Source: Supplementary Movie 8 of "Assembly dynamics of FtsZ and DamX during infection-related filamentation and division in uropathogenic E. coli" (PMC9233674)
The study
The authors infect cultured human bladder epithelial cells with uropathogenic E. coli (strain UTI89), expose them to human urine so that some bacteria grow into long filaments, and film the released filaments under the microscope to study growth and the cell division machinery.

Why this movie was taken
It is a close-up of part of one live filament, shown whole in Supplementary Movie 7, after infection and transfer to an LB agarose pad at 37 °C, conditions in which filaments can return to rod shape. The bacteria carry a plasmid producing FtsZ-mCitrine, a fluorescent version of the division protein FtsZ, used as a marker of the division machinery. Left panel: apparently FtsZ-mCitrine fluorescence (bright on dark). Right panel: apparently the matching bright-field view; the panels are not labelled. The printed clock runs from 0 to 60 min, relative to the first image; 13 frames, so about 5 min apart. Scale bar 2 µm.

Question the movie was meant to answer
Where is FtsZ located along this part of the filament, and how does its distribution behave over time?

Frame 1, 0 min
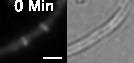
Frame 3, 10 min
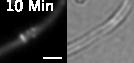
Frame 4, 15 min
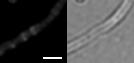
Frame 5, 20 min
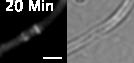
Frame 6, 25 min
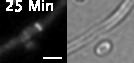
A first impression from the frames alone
New FtsZ assemblies repeatedly appear near the midpoint between a preceding pair. Seen: the two bands at 0 min are about 2.5 µm apart, and the dim spots at 10 min lie close to halfway between those positions. That region then gives the arc at 15 min and, slightly displaced, the compact ring at 20 min. The single band at 40 min lies about halfway between the close pair at 35 min. The two compact bands at 45 min, roughly 6 µm apart, are gone at 50 min, and the only new pair of edge spots lies close to halfway between them. Known: Z-ring placement in E. coli is set by Min and nucleoid occlusion, and in filaments Min can form striped patterns with several minima. Inference: sites may switch by a spacing rule, such as a re-phased Min pattern, a newly opened nucleoid gap or lateral inhibition between rings, rather than at random. Three cases are few, and the 35 to 40 min case is equally explained by the rear assembly being carried forward by growth.

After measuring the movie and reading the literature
No midpoint rule shown for new FtsZ bands
In one growing bacterial filament, two of three picked cases did have a new FtsZ band about halfway between two earlier ones, but along the whole filament the number of new bands near a midpoint was what chance would give.

FtsZ forms the ring that marks where a bacterium will divide. In this infection-derived E. coli filament the rings come and go within minutes. The first reader saw new assemblies appear midway between earlier pairs and wondered about a spacing rule.

First, what could not be done: there is one wild-type filament, imaged every 5 min, with no Min or DNA marker and no min mutant. Mechanism is therefore untested.

The close-up is a crop of Movie 7, so I straightened the whole filament and carried every assembly forward with growth. Two of the three cases hold. At 10 min the new spots lie at 178.0 px against a midpoint of 177.8, though they are dim. At 50 min they lie at 186 against 186.0 uncorrected or 189.6 corrected. The 40 min band is about 0.3 µm from both the midpoint and the growth-carried rear band, so it cannot be called new.

Along the whole filament the rule fails. My first test found no preference (19-46 events, p 0.20-0.72), but it treated some growing faint assemblies as new and missed the first case by looking back only one frame. In the corrected test, 7 of 29 new assemblies lay within a tenth of the gap from the midpoint, where chance gives 7.1; looking back two frames, 10 of 37 against 9.9. A strict rule would have been caught in simulation (power 0.96 or more); a partial one might not.

One result goes the other way. In the corrected test the average new assembly was somewhat closer to the gap middle than chance, with p of 0.026 and 0.041 in two settings and 0.09-0.19 in the other six, uncorrected. New rings may avoid the close neighbourhood of old ones, or blur may hide them there. The two good cases do not look like one site carried by growth: the 10 min site would be near 230 px at 50 min, not 186, within large accumulated error.

The best explanation is irregular ring turnover seen through a small window. The paper says as much: rings re-form in various places at highly irregular intervals, and Fig. 3 plots this filament. Fig. 4g shows ring loss in the ΔdamX cell of Movie 10, where I saw no midpoint pattern, by eye and peak list only. Order does appear for the stable DamX rings (Fig. 6b). Min zones about 7 µm apart are known in E. coli filaments (PMC4429545), and re-use of division sites in FtsZ-depleted filaments is known too (PMC5061873).

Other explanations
1. A weak preference for the middle part of gaps, by lateral inhibition, Min zones or FtsZ depletion near existing rings; about 0.2. For: mean distance below chance in 8 of 8 corrected settings, p 0.026-0.19; cases 1 and 3. Against: no excess within 0.1 of the midpoint; settings are not independent; nearby assemblies may be hidden by blur, and a wider blind zone than my 6 px would give the same hint. With 8 px in a check the hint is absent, though that test had a laxer definition of new.
2. Re-use of one fixed site by cases 1 and 3; about 0.07. For: a rough whole-filament scaling puts them at similar fractions (my estimate). Against: carrying the 10 min site frame by frame puts it at about 230 px at 50 min, not 186, a 4.8 µm miss, though errors add up over 8 steps.
3. Old assemblies slid or were carried. Case 2: about 0.5. Case 1: cannot be excluded, since the remnant at 197 px at 5 min could have shifted to 178. Case 3: unlikely, about 3 µm in 5 min.
4. Artefact of noise, focus or per-frame display scaling; about 0.05 for the whole pattern. The strong bands are real; the faint peaks (0.2-0.3) are uncertain.
Rival 3 concerns single cases and can coexist with the main explanation.

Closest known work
Nearest: PMC9233674 (source, opened): same filament, same turnover, irregular FtsZ spacing, ordered DamX rings. It does not test where a new FtsZ ring falls relative to earlier ones.
PMC4429545 (opened in passages): review; in filamentous E. coli, Min zones appear and disappear with about 7 µm spacing and likely restrict where Z rings form away from the poles. Same idea as the first reader's striped Min; no test of midpoint insertion in the passages read.
PMC5061873 (opened in passages): FtsZ-depleted E. coli filaments keep and re-use potential division sites, with Min and nucleoid occlusion suggested. Differs: depletion, fixed-cell immunolocalization.
PMC3956765 (abstract only): FtsZ placement by Min in nucleoid-free cells.
Left as new: only the negative test in one filament. My searches reach openly licensed papers only.

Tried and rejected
SM8 crop alone: too few, hand-picked cases. Lab-frame positions: rejected, the filament lengthens from about 250 to 315 px in 20 min. Automatic end-finding failed in frame 5, so anchors were read by hand; they are approximate from 50 min on, where daughters overlap. The 55-60 min step was left out. First whole-filament test kept but replaced as the main test, because it counted growing faint assemblies as new and looked back only one frame; the corrected test moved the mean-distance result towards a weak middle preference and left the midpoint count at chance. One fixed site for cases 1 and 3: tested, not supported. DamX movies not opened: different protein.

